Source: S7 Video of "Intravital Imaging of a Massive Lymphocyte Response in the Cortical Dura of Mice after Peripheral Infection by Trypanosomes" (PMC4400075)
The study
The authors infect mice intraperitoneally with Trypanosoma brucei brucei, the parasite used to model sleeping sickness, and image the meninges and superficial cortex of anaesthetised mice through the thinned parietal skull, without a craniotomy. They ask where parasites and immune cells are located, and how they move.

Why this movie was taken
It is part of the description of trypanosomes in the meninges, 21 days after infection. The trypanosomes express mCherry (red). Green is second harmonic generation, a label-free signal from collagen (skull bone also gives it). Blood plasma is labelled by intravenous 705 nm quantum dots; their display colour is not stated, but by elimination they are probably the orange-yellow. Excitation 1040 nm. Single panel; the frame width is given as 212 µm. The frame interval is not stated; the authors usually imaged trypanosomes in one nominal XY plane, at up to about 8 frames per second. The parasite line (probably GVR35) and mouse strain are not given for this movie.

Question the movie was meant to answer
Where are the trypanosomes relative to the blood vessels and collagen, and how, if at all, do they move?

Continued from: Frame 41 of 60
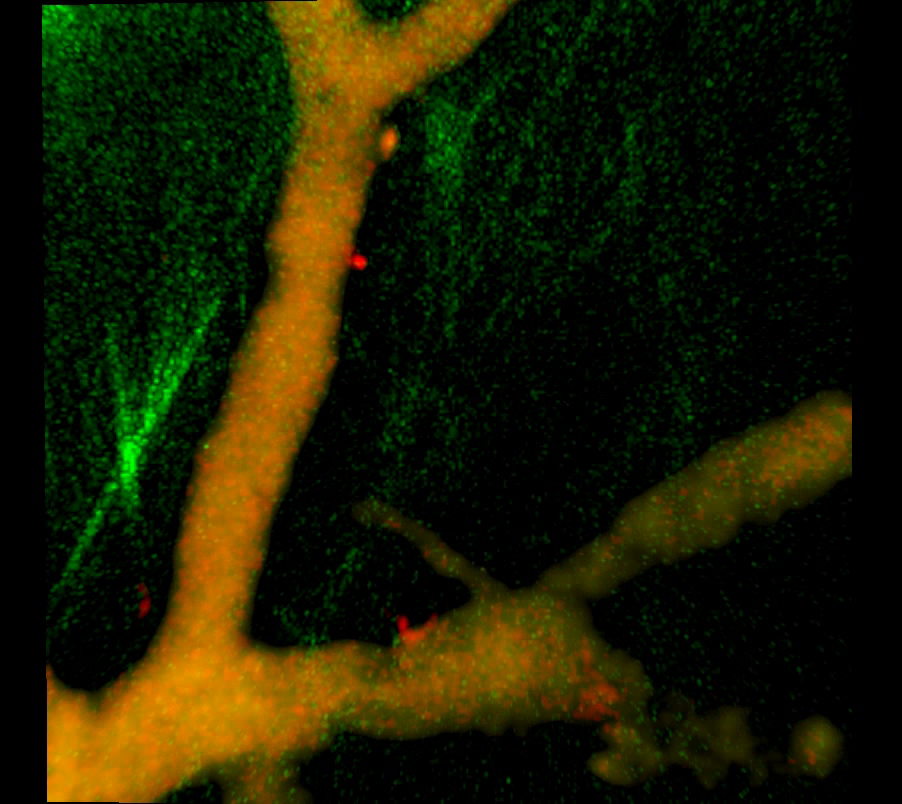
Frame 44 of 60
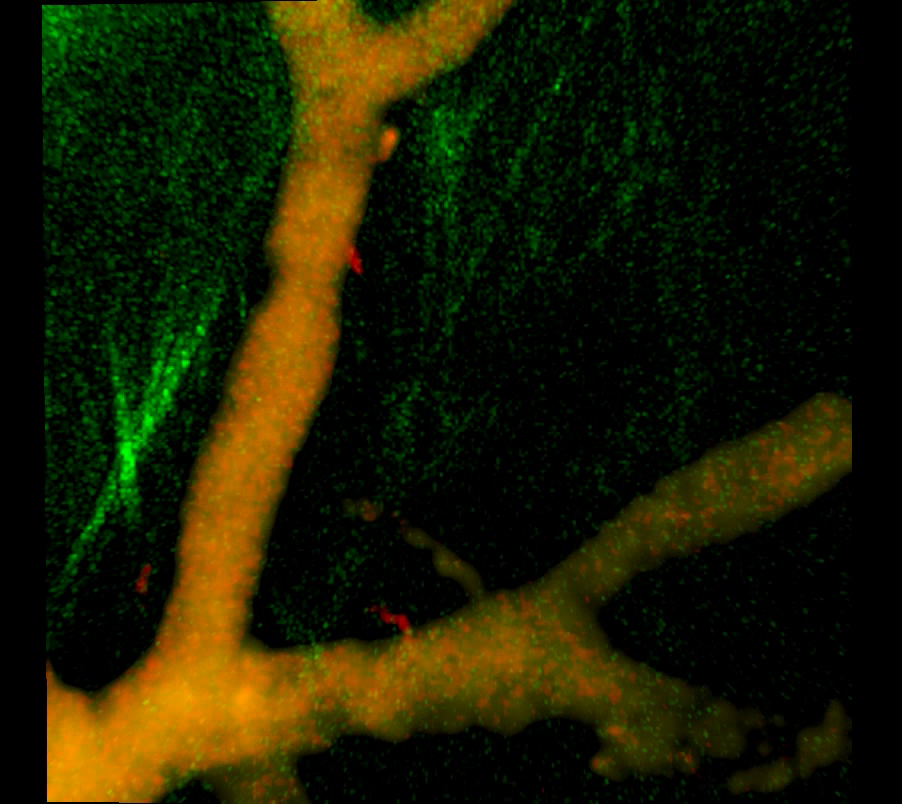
The parasite on the side vessel peels off the wall and threads into the tissue toward the trunk. The U's far arm is lost from view first, then the near arm lengthens and leans outward, until a wavy body about 12 µm long stands almost clear of the plasma, only its rear at the margin. Its leading tip gains about 7 µm. Flagellar bending pulling the body out of a fold would fit, and the clearance strengthens the case that this cell was outside the lumen all along.

The parasite beside the trunk stays a compact spot at first, then reopens into a rod about 7 µm long against the wall. This supports steep tilting at the margin; nothing shows it crossing.

The third parasite fades, shows as a row of spots, then re-forms about 5 µm further along the trunk, away from the junction. It comes only about 2 µm nearer the collagen bundle, so it runs beside the vessel rather than to the fibres and remains loosely confined.

The diffuse patch over the side vessel is gone within one frame, and another flashes in the lower trunk, so blood-borne material or bleed-through now seems likelier than a lingering tissue parasite.

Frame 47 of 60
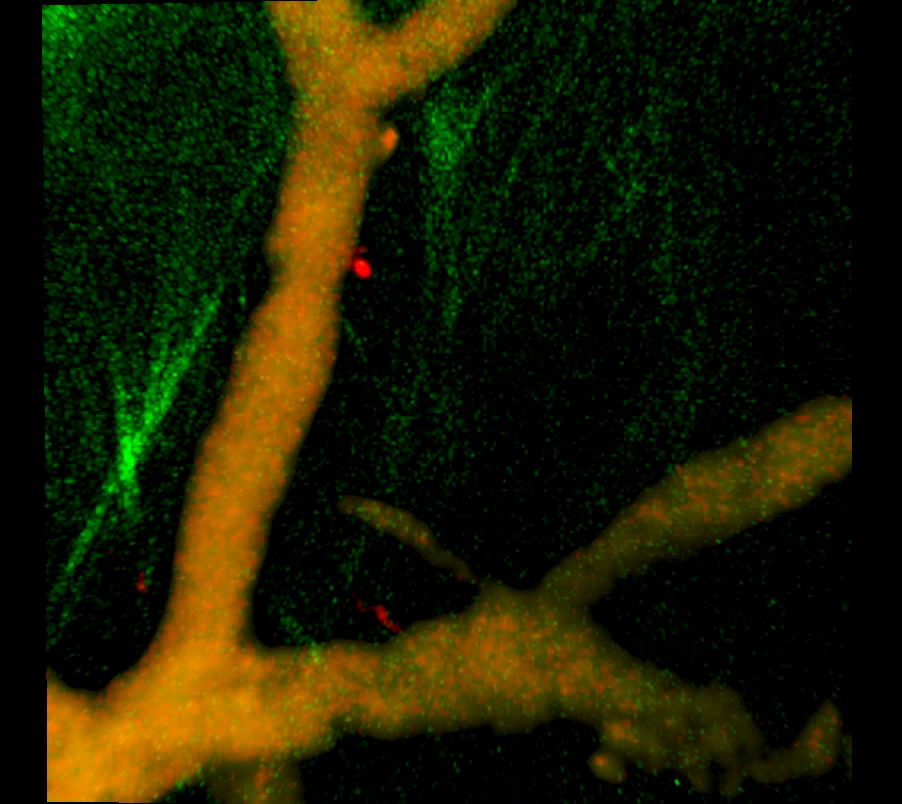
The parasite from the side vessel keeps creeping outward toward the trunk, but more slowly than when it peeled off. Its thin leading tip gains about 5 µm over the first two steps and then stalls, while its rear follows by only about 3 µm and stays near the plasma margin. The body remains wavy throughout, so flagellar bending probably drives this, with the surrounding tissue limiting the gain.

The parasite beside the trunk goes the other way, from rod back to compact spot. Its lower end brightens and rounds up step by step as the upper part thins and fades, probably because the cell is again turning end-on. The bright end now sits just outside the plasma column, which favours pivoting beside the wall over entering the vessel.

The third parasite shrinks to a faint spot in place, probably leaving the plane.

In the thin branch, the gap shifts about 15 µm toward the side vessel within one frame and then closes, as a plasma-excluding blood cell draining that way would produce. The branch is therefore probably a capillary feeding the side vessel, which fits a collecting venule.

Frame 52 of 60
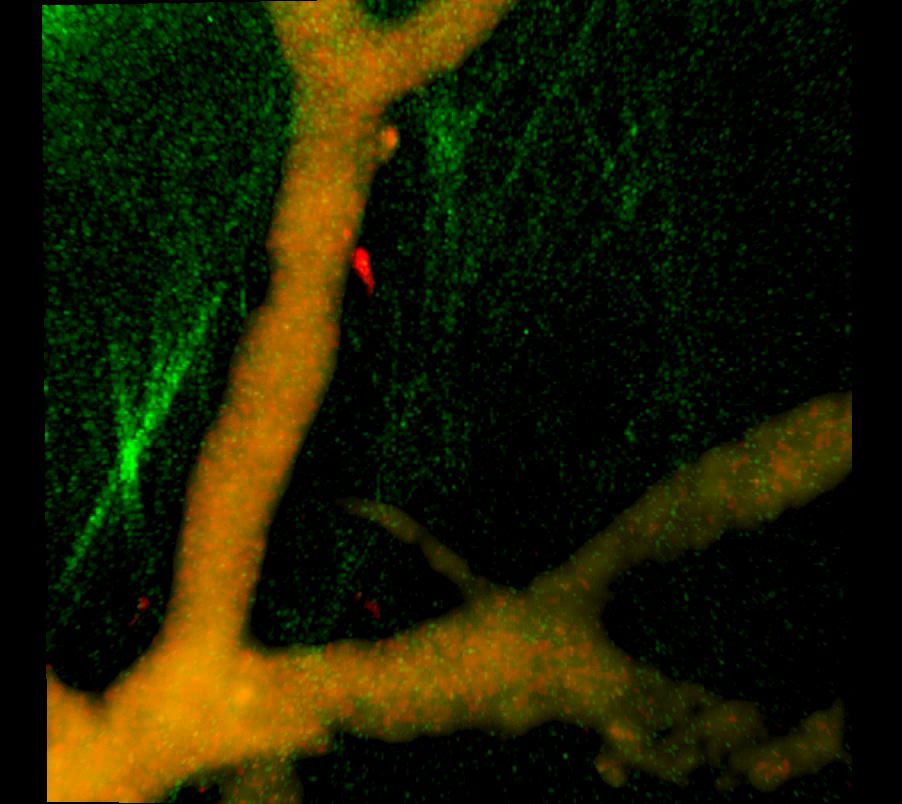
The parasites mostly flex in place over this interval, with little net travel. The one beside the trunk stays compact and angular for most of it, then abruptly extends a tapering tip about 4 to 5 µm back along the wall, away from the knob. Its thick upper end stays against the vessel, so the cell is probably levelling out from an end-on pose. It remains outside the plasma, with no sign of entry.

In the last frames a second, smaller mCherry spot, about 3 µm wide, appears within the trunk's plasma edge just on the knob side of that parasite. It may be another parasite at the wall, seen end-on.

The parasite that left the side vessel bends its front into a hook, then a stair-step, then a smooth wave about 15 µm long, yet its tip stays within a few micrometres of the same place. Its stall therefore persists despite active bending. It finally dims and fragments, rear first, probably sliding out of the plane.

The third parasite returns from its faint spot as a short rod about 5 µm further toward the vessel junction, confirming that it had merely left the plane.

The thin branch narrows midway and refills, which fits passing blood cells.

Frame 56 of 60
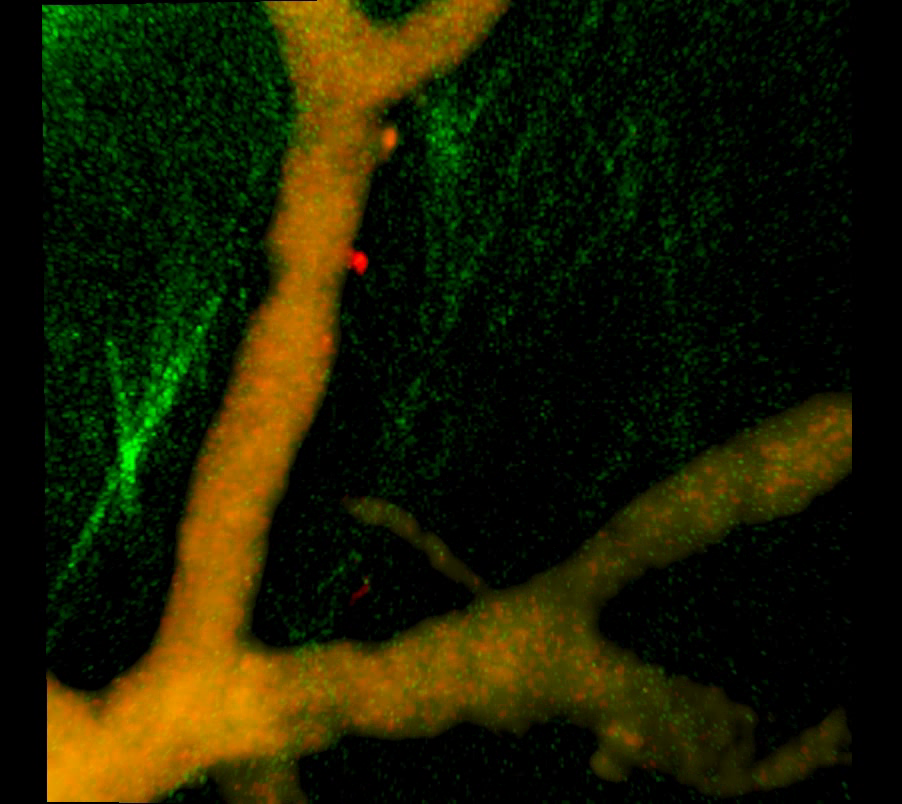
A small mCherry body now glides along the inside edge of the trunk's plasma, passing right beside the parasite there and travelling nearly 30 µm toward the junction, about 5 to 9 µm per frame. Material in the free stream flashes for a single frame, so this slower, wall-hugging path suggests a cell rolling or crawling on the vessel wall, probably a trypanosome seen end-on or a host cell carrying parasite material. A parasite moving just outside the wall is also possible.

The larger parasite beside the trunk undoes its brief extension: over the first two steps its tapering tip shortens by several micrometres, and the cell then remains a bright, compact spot about 6 µm across. Its thick end hardly moves and keeps touching the plasma margin, so it has probably pivoted end-on again. Repeated pivoting about one place suggests that end is held there by attachment or confinement; nothing shows crossing.

The parasite that left the side vessel has not slid away entirely, as I suggested. Its fragments rejoin as an angle, then become a dim oblique rod about 6 µm long, its former rear portion lost from view. The visible part lies fully clear of the plasma and lines up with a faint collagen strand, though fibre guidance is only a guess.

The third parasite fades and vanishes, probably leaving the plane again.

The thin branch briefly looks beaded, then smooths, as blood cells passing in single file through a capillary would produce.

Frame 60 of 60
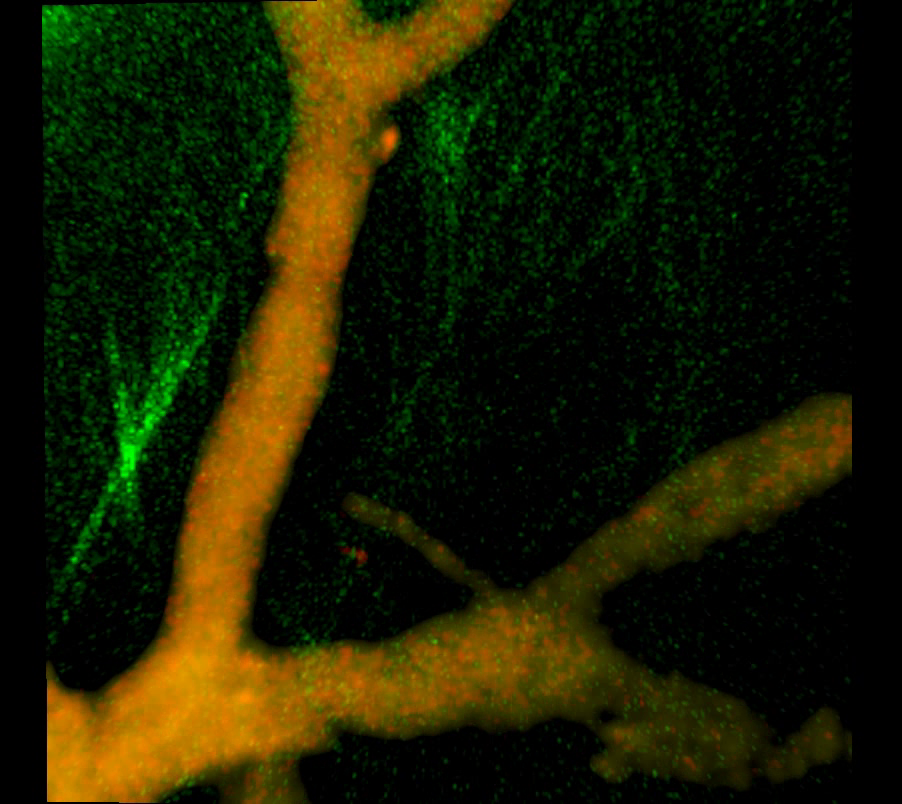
The parasite beside the trunk drops out of view. Its compact spot first draws slightly inward against the plasma margin, shrinks to a speck and is then gone, while the knob and vessel outline hardly change, so the cell itself probably moved out of plane, over or under the vessel. It disappeared and returned at this same spot around frame 39, so the loss may not be lasting. It weakens my case that the thick end was held there. Entry into blood would look the same in one plane, so it remains unproven.

The small mCherry body that glided along the trunk's plasma edge slows step by step, from about 5 to less than 2 µm per frame, and comes nearly to rest about 7 µm further on. Slowing to a stop while the blood-borne signal around it keeps changing fits a cell gripping the wall, on either face of it.

The parasite from the side vessel resumes travel. Its rod turns upright, breaks into pieces and reappears as a small cluster about 9 µm further from that vessel, toward the thin branch's tip. A wavy body threading obliquely through the plane would give this.

The third parasite does not return. Across the movie, the trackable larger parasites worked outside the plasma column, among vessels and collagen, alternating flexing in place with short bouts of travel, probably flagellum-driven.

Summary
In these living meninges, plasma stays within sharply bounded vessels, probably venules, while mCherry-positive trypanosomes work in the collagen-bearing tissue outside. Flagellar beating probably bends each body; the surroundings seem to decide whether bending produces travel. Times are frame numbers, because the interval is not stated.

The parasite beside the trunk unfolded and crept along the wall (1–14), then advanced about 18 µm in a burst to a plasma-bright knob (by 22). It folded and unfolded there (28–33), returned roughly 20 µm (by 38), vanished at 39 and came back at the same spot (40), pivoted beside the wall (44–56) and left view by 60. A second parasite lay over the side vessel as a faint streak from the start, shifted to its margin and flexed there (9–22), followed the margin back and forth (22–41), peeled into the tissue (44), stalled (47–52) and moved on by 60. A third, near the collagen bundle, mostly flexed locally, fading in and out of the plane until it vanished by 56. A small mCherry body appeared at the trunk's plasma edge at 51, glided about 37 µm along it and slowed to rest by 60. The vessels and collagen kept their overall arrangement throughout.

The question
Partly answered. The trackable trypanosomes are best read as extravascular: one lies clear of the trunk's plasma in frames 1, 9 and 31, and another stands almost clear of the side vessel in 44 and fully clear in 60. They lie in perivascular tissue among collagen fibres, but nothing shows them following fibres. This fits dura, where *T. brucei* is reported to squeeze among collagen fibres close to small vessels [PMC5595162]. They move actively, alternating flexing in place with short travel; the outward and return trips beside the trunk (14–22, 33–38) argue against passive drift. One plane cannot place parasites overlapping a vessel (14, 41) or the small wall-hugging body (51–60), or settle wall crossing. Speeds per second cannot be given, and parasites in the free stream cannot be separated from quantum-dot bleed-through.

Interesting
1. The parasite beside the trunk travelled to the knob and came back. It may have met an obstacle in a narrow perivascular space, then turned round or swum backward, as trypanosomes do in artificial collagen networks by reversing their flagellar beat [PMC3499580]. The reversal of travel is clear; its mechanism is uncertain. Fast volumetric imaging with a flagellar-tip or kinetoplast label would show which end leads.

2. A small mCherry body moved along the trunk's plasma edge at up to about 9 µm per frame, then stopped (51–60). It could be a parasite rolling or crawling on the endothelium, a parasite just outside the wall, or a host cell carrying parasite material. The track is clear; its identity and which side of the wall it is on are not. Volumetric imaging with an endothelial and a leukocyte label would decide.

3. The thin branch repeatedly broke and refilled (gapped in 1 and 44, whole in 60). Its bright and dark segments tend to move about 10 to 18 µm per frame toward the side vessel, and the gaps do not follow focus-sensitive signals such as collagen. Plasma-excluding blood cells draining through a capillary into a venule are therefore the best reading, with moderate confidence. Line scans with labelled red cells and leukocytes, compared with uninfected mice, would show whether infection alters capillary flow.

